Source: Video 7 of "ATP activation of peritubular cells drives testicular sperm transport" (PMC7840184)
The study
The authors ask how still-immotile sperm are moved inside the seminiferous tubules of the testis, and examine the smooth muscle-like peritubular cells of the tubule wall and their responses to extracellular ATP, in culture, in isolated tubules and in living mice.

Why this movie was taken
It is part of the in vivo observations without added stimulus. In an anaesthetised adult mouse, one testis, with its blood supply and vas deferens intact, is held in a saline-filled chamber at 35 °C and its surface is filmed face-on in reflected light (greyscale, no fluorescent marker; genotype not stated for this movie). Superficial tubule segments and testicular blood vessels are in view. The caption mentions low-magnification (1.5 x 1.4 mm field) and high-magnification recordings; where the magnification changes is not known. The methods give 5-10 images per second for this type of recording. Printed label: replay speed 5.7x. Scale bar 300 µm in the frames shown; it suggests a wider field than the caption states.

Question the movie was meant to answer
In the living, unstimulated testis, do the seminiferous tubules or their contents move, and if so, how and where?

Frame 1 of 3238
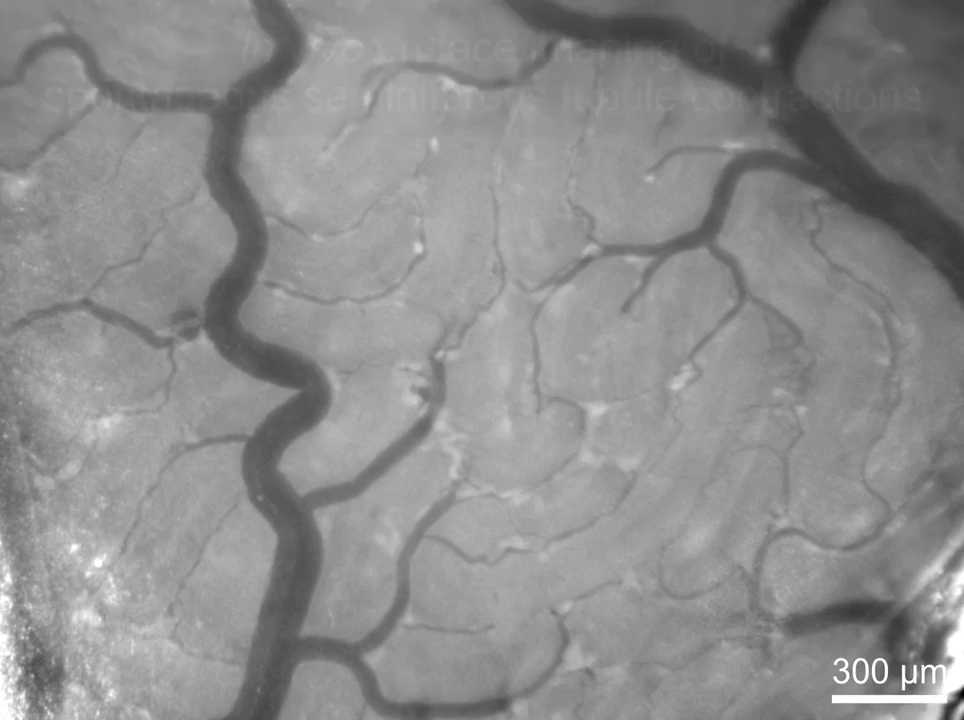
The testis is intact and blood-filled, with seminiferous tubules packed as pale, curving bands beneath a thin, translucent capsule. Each tubule holds a germinal epithelium of Sertoli and germ cells around a fluid-filled lumen, enclosed by a thin wall of flattened, smooth muscle-like peritubular cells. Blood stays outside the tubules: haemoglobin darkens the broad, winding surface vessels and their fine branches, many of which follow the interstitial clefts between neighbouring loops, where small bright patches are probably interstitial tissue.

Sperm released from Sertoli cells cannot yet swim usefully, so something else must carry them toward the rete testis. Fluid secreted by Sertoli cells supplies some flow, and peritubular cells could add force by contracting, as they do in response to ATP in other preparations. Here no stimulus is given, so any wall movement would have to arise within the living organ.

The vessels are dark and continuous, consistent with a preserved blood supply, although one frame cannot show flow. The tubules run smoothly with no obvious local constriction, but a still image cannot separate relaxed from contracting walls. A true contraction should indent or shift one tubule segment relative to its neighbours, whereas breathing or pulse should move vessels and tubules together.

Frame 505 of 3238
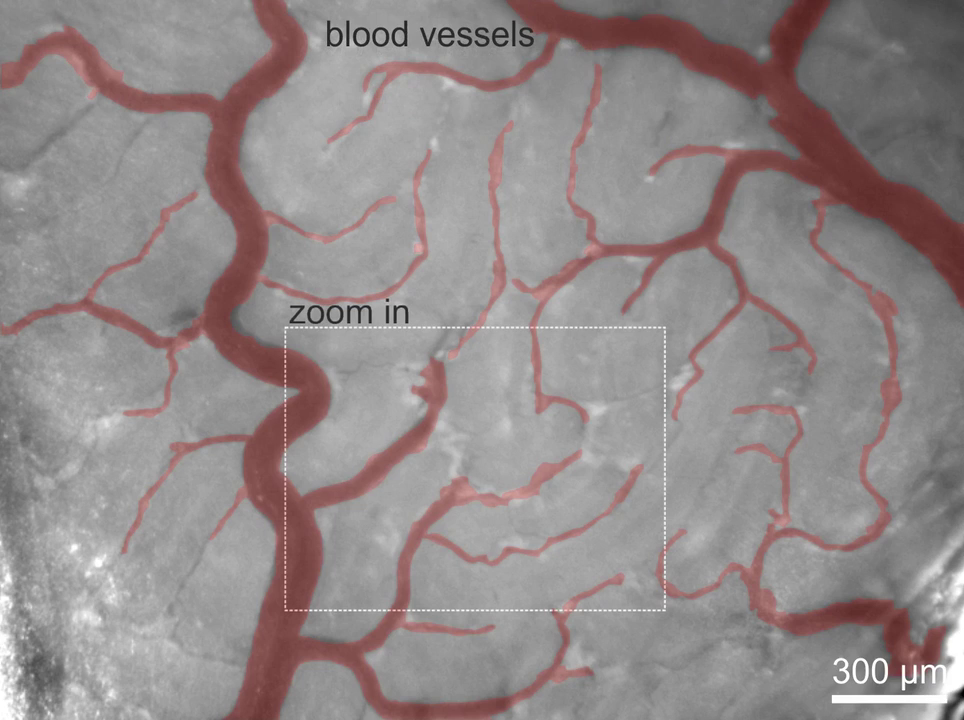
The tubules and vessels show no visible change over this interval. No tubule loop indents or slides against its neighbour, and the vessels keep their calibre and course. This may be a held image while the authors add labels, so it does not show that the peritubular cells are resting. The printed title announces spontaneous contractions, but nothing seen so far demonstrates one.

The authors' tracing does clarify the anatomy: wide surface trunks feed or drain fine branches, many of which curve along the clefts between tubule loops. The label does not separate arteries from veins. The area chosen for enlargement holds several closely packed loops and their interstitial vessels.

One refinement to my earlier test: because these fine vessels lie against the tubule walls, a contracting tubule would probably tug them too. Local, uneven displacement would therefore point to contraction, while the large trunks and distant tubules moving in unison would suggest breathing or pulse.

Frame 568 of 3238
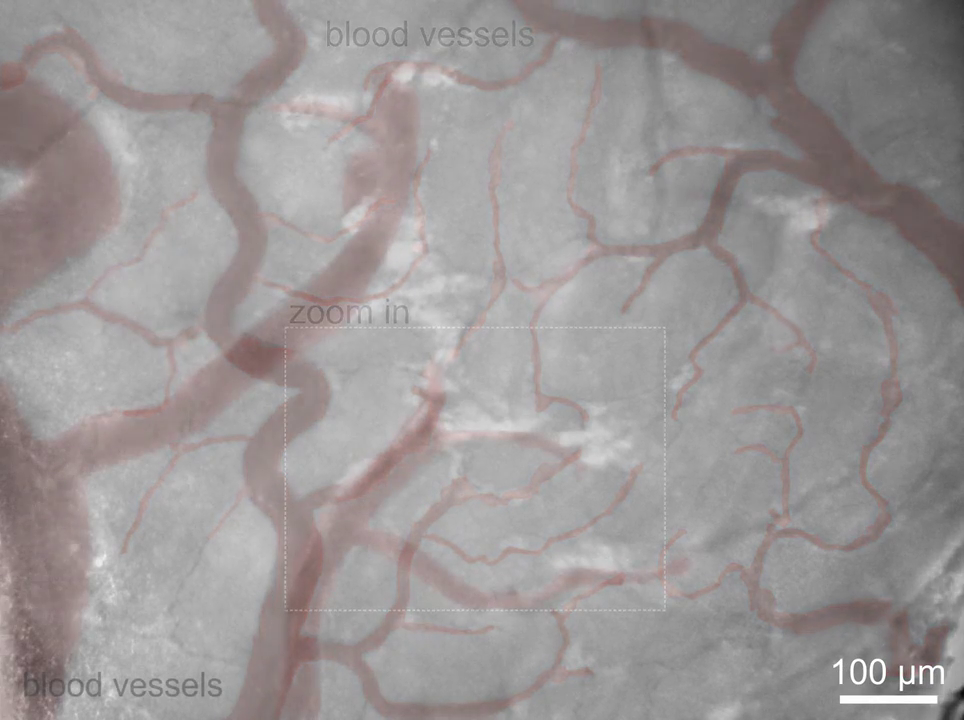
The testis shows no tubule or vessel movement here: the apparent crossing of large vessels comes from two magnifications of the same tissue dissolving into each other, not from vessels growing, dilating or shifting. The bend of the main trunk, its oblique branch and the finer interstitial vessels reappear enlarged in the arrangement outlined earlier, so the anatomy of the chosen region is preserved.

The closer view, about 1 mm across, should hold only a few tubule widths, given that mouse tubules are typically around 200 µm wide. That suits the question: peritubular cells form a very thin sheath, so their shortening would probably show as a small local indentation or a shift of one loop, easily lost in the wide view. The bright patches beside the vessels, probably interstitial tissue, mark clefts between loops and offer landmarks for such movement. Whether the peritubular cells are contracting remains untested.

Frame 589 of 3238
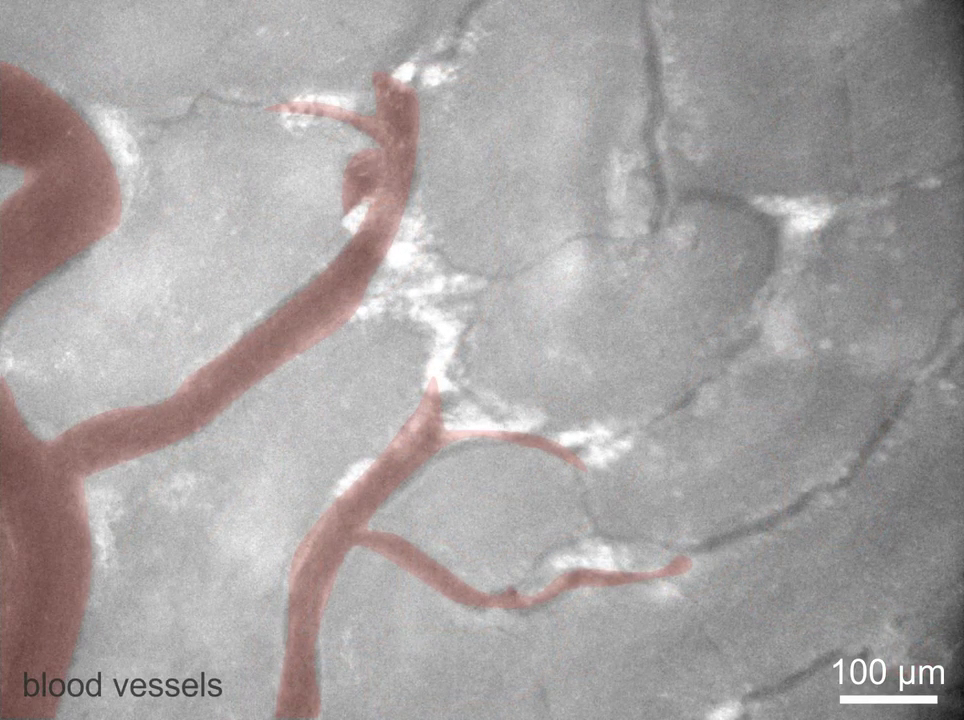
The tubules cannot be judged at rest or active here, because once the enlarged view stands alone it is a held image with the authors' tracing laid over it. The vessels that vanished belonged to the fading wide view, so none closed or lost blood, and slight mismatches between the painted tracing and the vessel margins do not count as dilation or movement.

The enlarged tissue strengthens the earlier anatomical reading. Broad, pale tubule segments, roughly 200 µm across where both borders can be followed, press together with only narrow clefts between them. Thin dark vessels follow those clefts, and bright interstitial patches, probably including Leydig cells, widen where several loops meet. One segment appears to turn beneath the capsule, outlined by a curved dark border.

Tight packing means a peritubular contraction could probably displace adjacent loops and their vessels as well as the contracting wall. Neither contraction nor luminal transport can be seen on a still picture.

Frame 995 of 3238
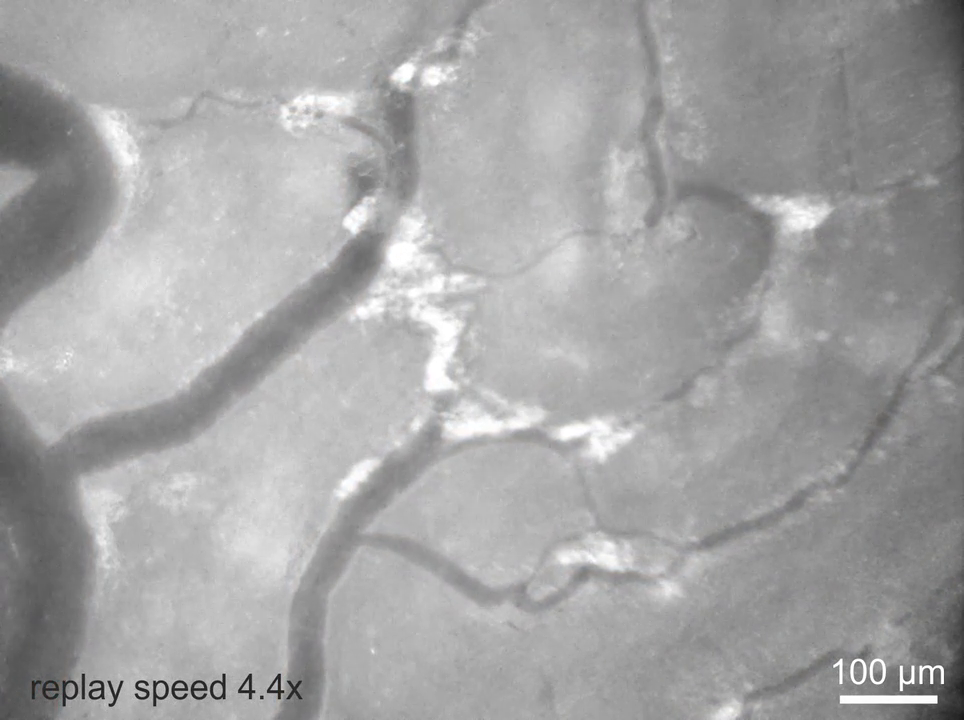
The tubules contract in travelling waves, two of them, once the recording resumes after the outlining. The authors' outline gives the anatomy: one tubule makes a hairpin around a narrow cleft of vessels and bright interstitial tissue, and a second, hook-shaped tubule bends just beside it. Their arrows were drawn on a held image and show nothing by themselves, but the motion then bears them out.

Between about frames 889 and 913 a band of darkening enters the outer limb of the hairpin, rounds the bend and runs up the inner limb. At about 967 to 985 a similar band descends one limb of the hook, rounds its bend and climbs the other. Each wave stays inside its own tubule while the large trunk keeps still, so breathing, pulse or a focus change cannot explain them.

Peritubular cells contracting in turn, reshaping the lumen and pushing fluid along, are the likeliest cause. The hairpin's bend and its vessels are drawn in by about 10 µm, mostly after the front has passed. No stimulus was given, so the activity is spontaneous. No clump of sperm can be followed.

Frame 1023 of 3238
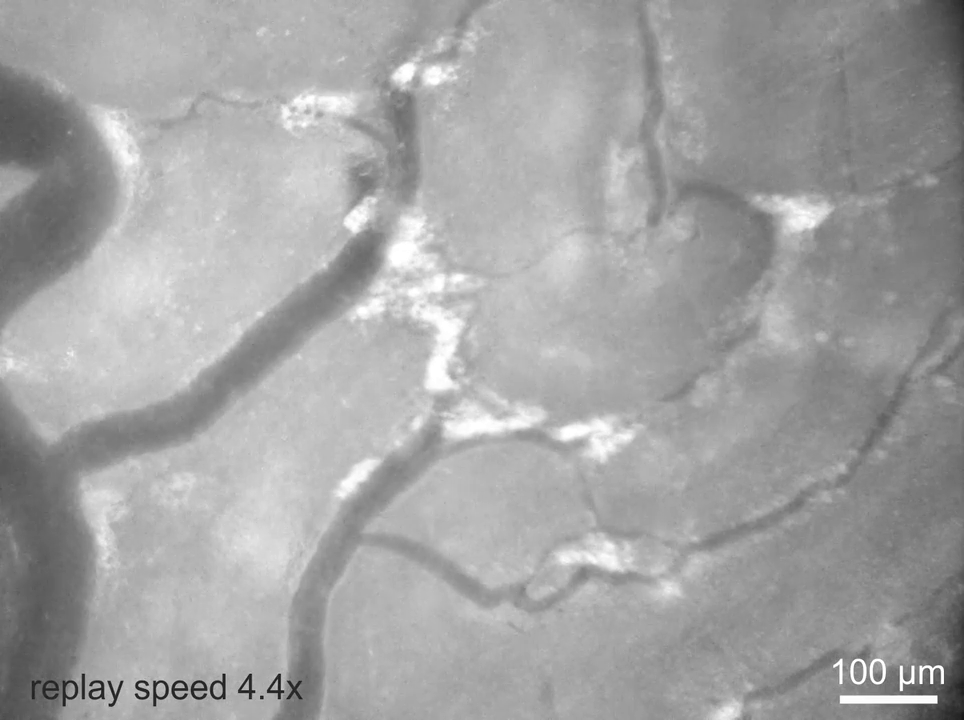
The tubules are quiet in this stretch, after the two waves. No new band travels round the hairpin or the hook, and landmarks on both creep by only about 1 to 1.5 µm, so the hairpin's bend has barely begun to recoil. The peritubular sheath behind the wave is probably holding its tone, or the packed neighbours are slow to slide back.

The vessels do change, but through their blood. A pale gap shows in the blood column of the small descending vessel at the start of the interval and is soon gone. The fine vessel crossing the hook tubule fades later. A gap between red cells passing along a capillary explains such brief fading better than a wall pulling the vessel out of focus, because neighbouring tissue hardly moves. The gap also suggests that flow continues while the testis is held.

The large trunks and vessels around the hairpin keep their positions. No luminal material can be seen moving.

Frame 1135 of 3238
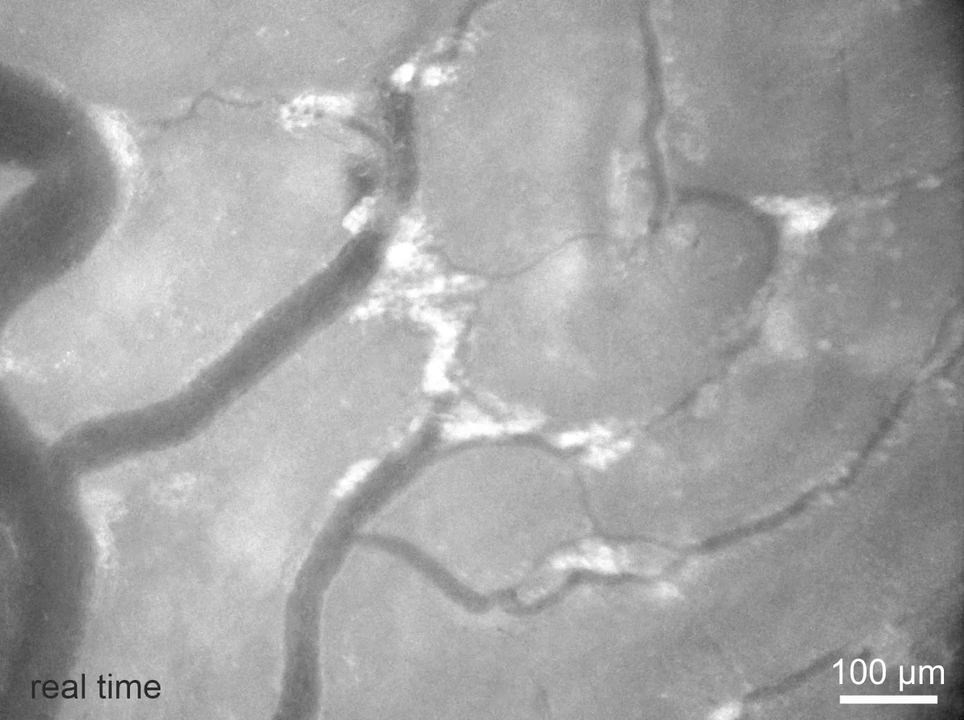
The tubules do not contract in this interval: the fast sequence ends, a held image carries the announcement of a real-time replay, and the recording then starts again from before the first wave. The interstitial patch between hook and hairpin therefore lies about 7 µm closer to the hairpin, and the hairpin's bend lies back in its unshifted place, only because the earlier state is being shown again. Neither is a relaxation of the peritubular sheath or a tilt from breathing.

The comparison is still useful, because it sets the tissue before the waves beside the tissue after them. The differences are confined to the hairpin, the hook and the clefts they share, while the large trunk and its oblique branch coincide. The two waves thus left a local, lasting deformation rather than moving the whole organ.

The fine vessel over the hook is faint and then distinct again across the same switch, so its return says nothing about flow or focus. Sperm transport remains unseen.

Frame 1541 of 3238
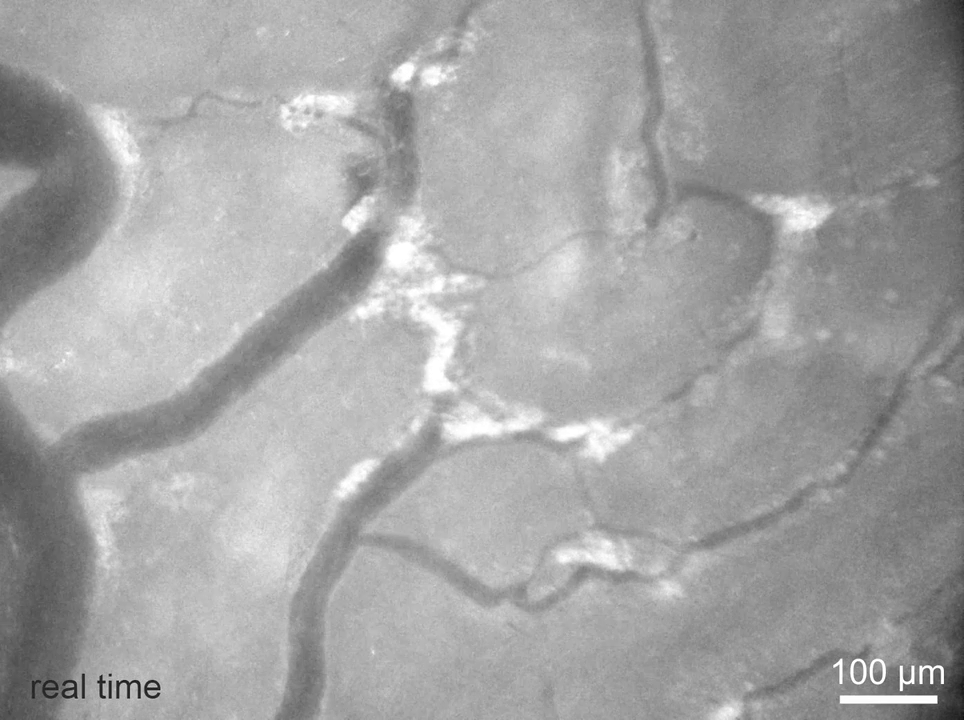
The hairpin tubule carries a contraction wave, seen here in real time; it is the same event as the first wave of the fast replay, not a second one. From about frame 1200 a darkening front runs along the outer limb, reaches the bend at about 1220, turns into the inner limb and leaves past the hook at about 1300. It covers about 1.2 mm in about 95 frames, roughly 0.3 to 0.4 mm per second if the file plays at 30 frames per second.

Behind the front the bend and its kinked vessel are drawn about 11 µm toward the open end of the hairpin, the parent vessel follows by about 5 µm, and the interstitial patch moves about 7 µm toward the hook. The trunk moves less than 1 µm. These shifts build up until about 1500 and persist, as expected if peritubular cells stay shortened after the front.

The inner limb does not narrow face-on; its borders part by a few micrometres. The dark band may therefore be a fluid-filled stretch pushed ahead of the squeeze, or a wall changing its curvature. Isolated seminiferous tubules have been reported to show fine, irregular contractions without clear peristalsis [PMC3765674], so the ordered wave in this intact organ is notable. Sperm cannot be resolved.

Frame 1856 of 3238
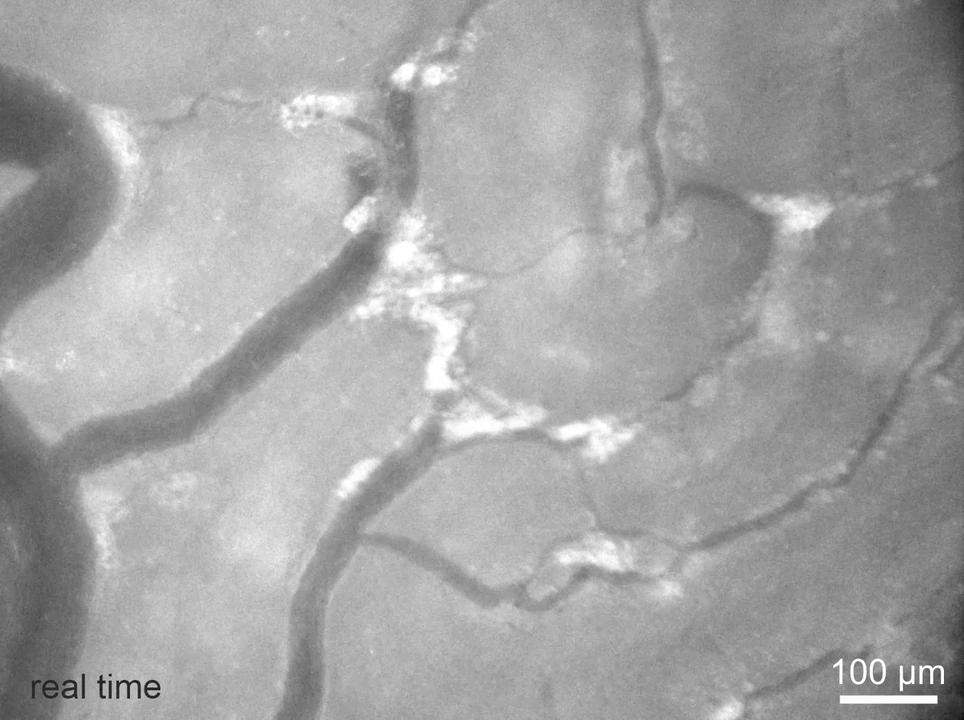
The hook tubule now contracts: between about frames 1657 and 1705 a darkening front passes down the limb beside the descending vessel, around the bend and up the other limb, as it did in the fast replay. It follows the hairpin's wave by some 400 frames, so neighbouring tubules fire separately rather than passing one wave straight across. It runs at about 14 µm per frame, a little faster than the hairpin's wave.

The hook presses on its surroundings. The interstitial patch in the shared cleft is pushed back toward the hairpin by about 2 µm and then rebounds beyond its starting point, while the trunks stay put. The hook's far limb brightens again by about 1765, but its bend remains darker, so lumen or wall recovers unevenly. The hairpin's bend is still drawn in, which fits sustained peritubular tone or slow recoil.

Pale marks inside the hook change as the front passes but cannot be followed along the lumen, so sperm transport is not shown. Late in the interval a pale gap slides down the blood column of the descending vessel, so small-vessel flow continues.

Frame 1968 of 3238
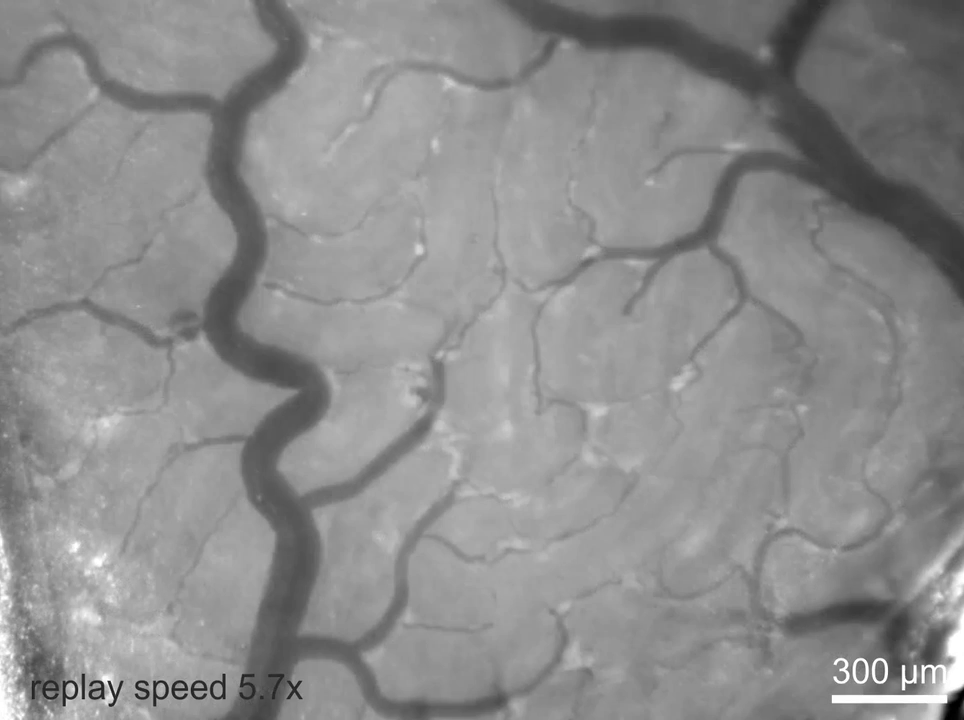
The tubules show no further movement here, but this is no sign of rest: the enlarged view is a held image while the authors announce a wider view. The hook's bend looks lighter as the hold begins because the picture switches, not because the sheath relaxes. The switch to a field about 2.5 mm across brings back the same trunk, oblique branch and interstitial patches; no vessel has grown or closed.

The wide view sets the hairpin and the hook among many stacked, curving loops, each with its own peritubular sheath. It can test whether the waves seen in those two tubules are peculiar to them, arise at several sites independently, or recur in the same tubule. Faint pale streaks follow some loops; they could be luminal contents or light from curved walls, and one frame cannot show them moving.

The faster replay should also make the waves easier to see, since each took only a few seconds in real time if the file plays at 30 frames per second.

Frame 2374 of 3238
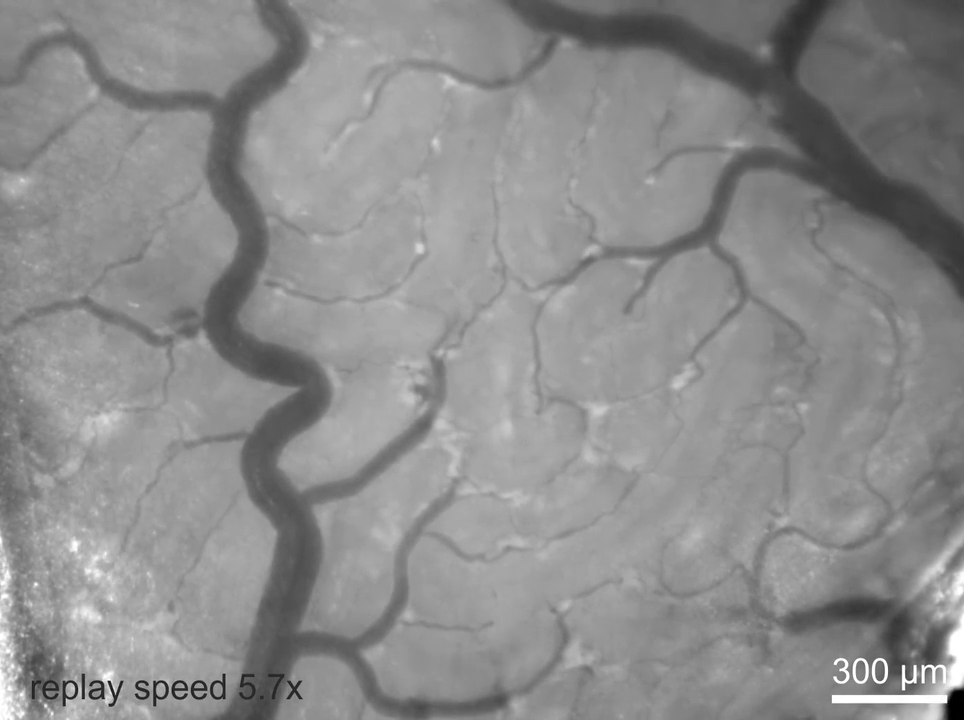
Many tubules contract in turn across the testis surface, each within its own borders. Darkening bands appear in the round loop below the forked vessel (about frame 2020), then in the nested loops beside the winding trunk (2035 to 2060), the upright loops above the forked vessel (2077 to 2101), the sinuous loop at the far margin (about 2100), and the hook and hairpin (2107 to 2167). After a lull, loops across the trunk and around its lower side branches follow (2215 and 2287 to 2360).

The contractions move neighbouring tissue. A small vessel between the nested loops is pulled about 14 µm. The hairpin's kinked vessel swings about 9 µm in the same direction as in the close view and mostly returns within about 20 frames, so the deformation reverses. The winding trunk bows by up to about 8 µm near active loops, while distant landmarks do not shift with it.

The local, sequential order fits peritubular cells driving each tubule and rules out breathing or pulse as the main cause. Nearby loops often follow one another closely, which could reflect a shared trigger or one continuous coiled tubule. Luminal clumps cannot be followed, so net transport is not shown.

